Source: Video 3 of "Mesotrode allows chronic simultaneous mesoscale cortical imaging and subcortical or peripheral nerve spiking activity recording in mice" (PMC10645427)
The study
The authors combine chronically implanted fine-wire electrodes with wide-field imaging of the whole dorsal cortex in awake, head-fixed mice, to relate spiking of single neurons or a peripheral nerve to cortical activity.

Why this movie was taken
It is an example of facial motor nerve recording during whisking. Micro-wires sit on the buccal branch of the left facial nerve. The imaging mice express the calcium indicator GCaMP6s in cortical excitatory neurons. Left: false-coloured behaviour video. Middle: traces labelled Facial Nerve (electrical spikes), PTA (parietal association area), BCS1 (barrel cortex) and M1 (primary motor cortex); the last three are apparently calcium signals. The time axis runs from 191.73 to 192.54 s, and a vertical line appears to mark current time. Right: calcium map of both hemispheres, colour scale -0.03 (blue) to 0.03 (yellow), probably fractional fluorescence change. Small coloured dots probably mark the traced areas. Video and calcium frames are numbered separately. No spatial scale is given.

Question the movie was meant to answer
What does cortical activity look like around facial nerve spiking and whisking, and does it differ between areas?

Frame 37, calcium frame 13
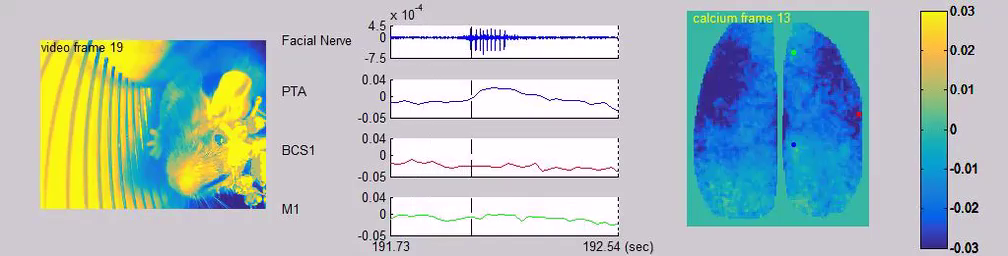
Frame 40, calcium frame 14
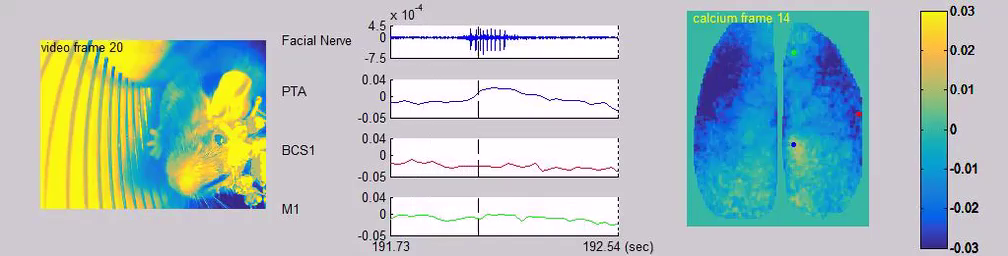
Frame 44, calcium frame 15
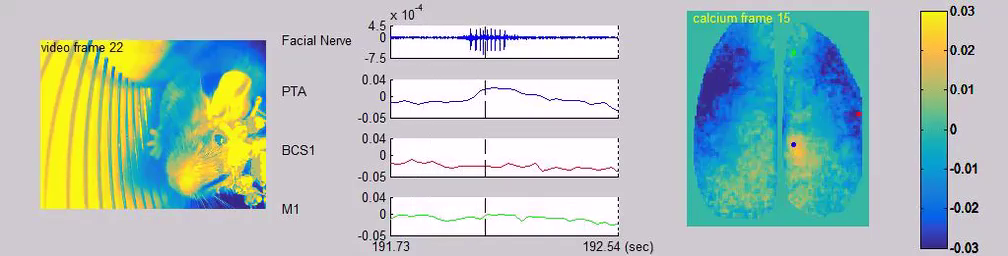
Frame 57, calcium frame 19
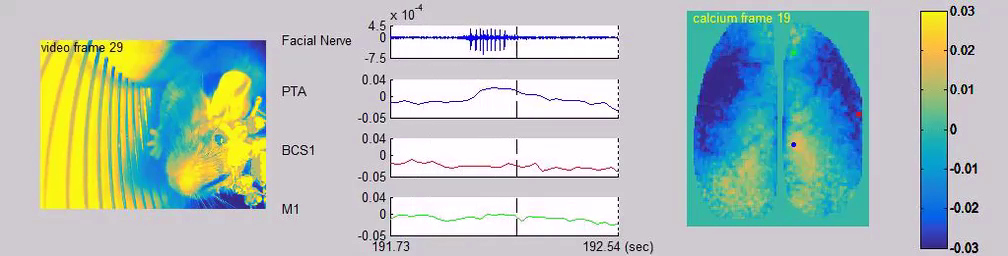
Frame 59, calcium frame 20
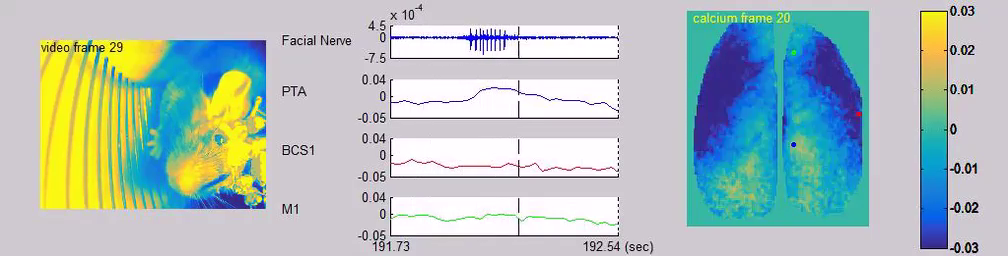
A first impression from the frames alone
Parietal cortex is recruited on both sides during a single whisk while the barrel cortex site stays flat. Seen: PTA turns up as the whiskers start forward and the large nerve spikes begin. It becomes a distinct focus by calcium frames 14-15, and the opposite hemisphere brightens too. BCS1 has no comparable rise and M1 lifts only slightly. Inference: touch-free feedback from one whisker pad would be expected to favour barrel cortex on one side, so a movement-related or arousal signal fits better. The parietal area could also belong to the motor command network. Caveats: there is one event, GCaMP6s is slow, and the BCS1 site lies on the rim of the map, so barrel cortex may be poorly sampled.

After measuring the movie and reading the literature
Parietal cortex brightens on both sides with whisking
In one whisking event, the back-middle cortex brightened on both sides as the facial nerve fired while the marked barrel cortex spot did not, and the source paper already reports this pattern as an average in five mice.

What cannot be tested comes first: there is one whisking event here, no pupil record, no mapped barrel field and no stated camera synchronisation, so cause is open.

The observation is real, 1 of 1 event. As the mouse sweeps its whiskers forward, with ear and cheek moving too, the facial nerve fires nine large spikes over 0.12 s. The parietal (PTA) site climbs by 3.0% dF/F, about fourteen times its earlier fluctuation, and the mirror-image cortex by 2.4%. The barrel cortex site changes by 0.18% and the motor site by 1.1%, both inside their earlier range. The brightening covers about a fifth to a quarter of each hemisphere and fades sideways, so it is wider than PTA. On the right, where lateral pixels are mostly not clipped, cortex beside the rim changes by 0.5% or less; on the left, clipping prevents a judgement.

The order is blurred. Whiskers start at 191.94-191.97 s, PTA at about 192.006 s and the first large spike at 192.014 s, with calcium sampled every 24 ms.

Video 2 shows one similar bilateral event, but PTA rises roughly 0.35 s after the face starts moving. The map match of 0.92 is weak support, because this movie's own pre-event change also resembles the event map (0.78).

The source paper already reports the finding: retrosplenial, M2 and PTA activation with facial nerve spiking, citing this movie, seen in 5 of 5 mice, with the lateral barrel field dimmer in the atlas overlay. It adds that silencing PTA reduces facial movement while M1 and barrel cortex firing did not decrease. Earlier work moved the whiskers on both sides by stimulating a nearby posteromedial spot. Going the other way, the paper's stimulation map in 6 mice is weak near the posterior midline and stronger at more lateral and anterior sites.

The reader's interpretation is partly supported. A movement-linked signal with PTA in the motor network fits the inhibition data. The case against touch feedback is weak, because the barrel site sits on the rim and both whisker pads may have moved (inference). Arousal and command remain unseparated in the passages searched. All seven supplements to Figure 6 were opened. What is left as new is loose timing between face movement and this cortical event, from two events, which is too little to claim. Low interest as a discovery.

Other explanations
1. Arousal or state change that recruits face, ear and posteromedial cortex (about 50% as a contributor; overlaps the main account). For: broad, bilateral, ear and cheek move, loose timing in Video 2, weak midline stimulation response. Against as sole cause: PTA silencing reduces facial movement. Pupil unmeasured.
2. Whisker or face sensory feedback (about 10% as main cause). For: rise follows visible motion by 30-60 ms. Against: BCS1 trace flat, right lateral cortex nearly flat where unclipped. Weak test: barrel field not functionally mapped, left side clipped, and feedback would be bilateral if both pads moved.
3. Blood-volume or brain-motion artefact (about 5%). For: raw channels not shown. Against: rise within about 60 ms, not vessel-shaped, M1 and BCS1 sites do not follow; the paper subtracts reflectance.
4. Chance spontaneous event (about 5% given the 5-mouse average; this single event alone cannot exclude it).
5. Display effect: excluded for PTA (numeric trace); real for left lateral cortex.

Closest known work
Nearest: PMC10645427 (source, opened): same phenomenon, averaged in 5 mice, plus inhibition test. Left as new: only single-event movement timing, from 2 events, which is not enough for a claim.
PMC5798595 (opened): stimulating a posteromedial region they call PtA evokes bilateral whisker protraction; same area and bilaterality, stimulation not recording.
PMC8285666 (opened): wide-field imaging in a lick task; widespread activity including PPC largely tracks movement, with orofacial suppression; trained and stimulus-evoked.
PMC5196025 (abstract only): whisk initiation signals in wM1; different area.
PMC13326863 (abstract only): spontaneous whisking comes with body twitches and later pupil dilation; auditory cortex.
PMC5328594 (abstract only): the spike-triggered mapping method.

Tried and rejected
Colour-scale or frame-repeat effect: 34 distinct calcium frames among 102 file frames, and trace and map agree. Clipping as the cause of flat lateral cortex: rejected on the right, not resolvable on the left. Sliding the same before/after contrast over the whole movie gives one maximum, 2.7% at PTA and 2.4% at the mirror, both at the event; falls reach -1.8% later, so the clip is too short for a null distribution. Cross-movie map match (r 0.92) is not specific: this movie's pre-event change gives 0.78 and Video 2's pre-event change 0.47 against the event map. Nerve-leads-PTA order: below one calcium frame. The anterolateral decline before the event was noted in both movies but not developed.

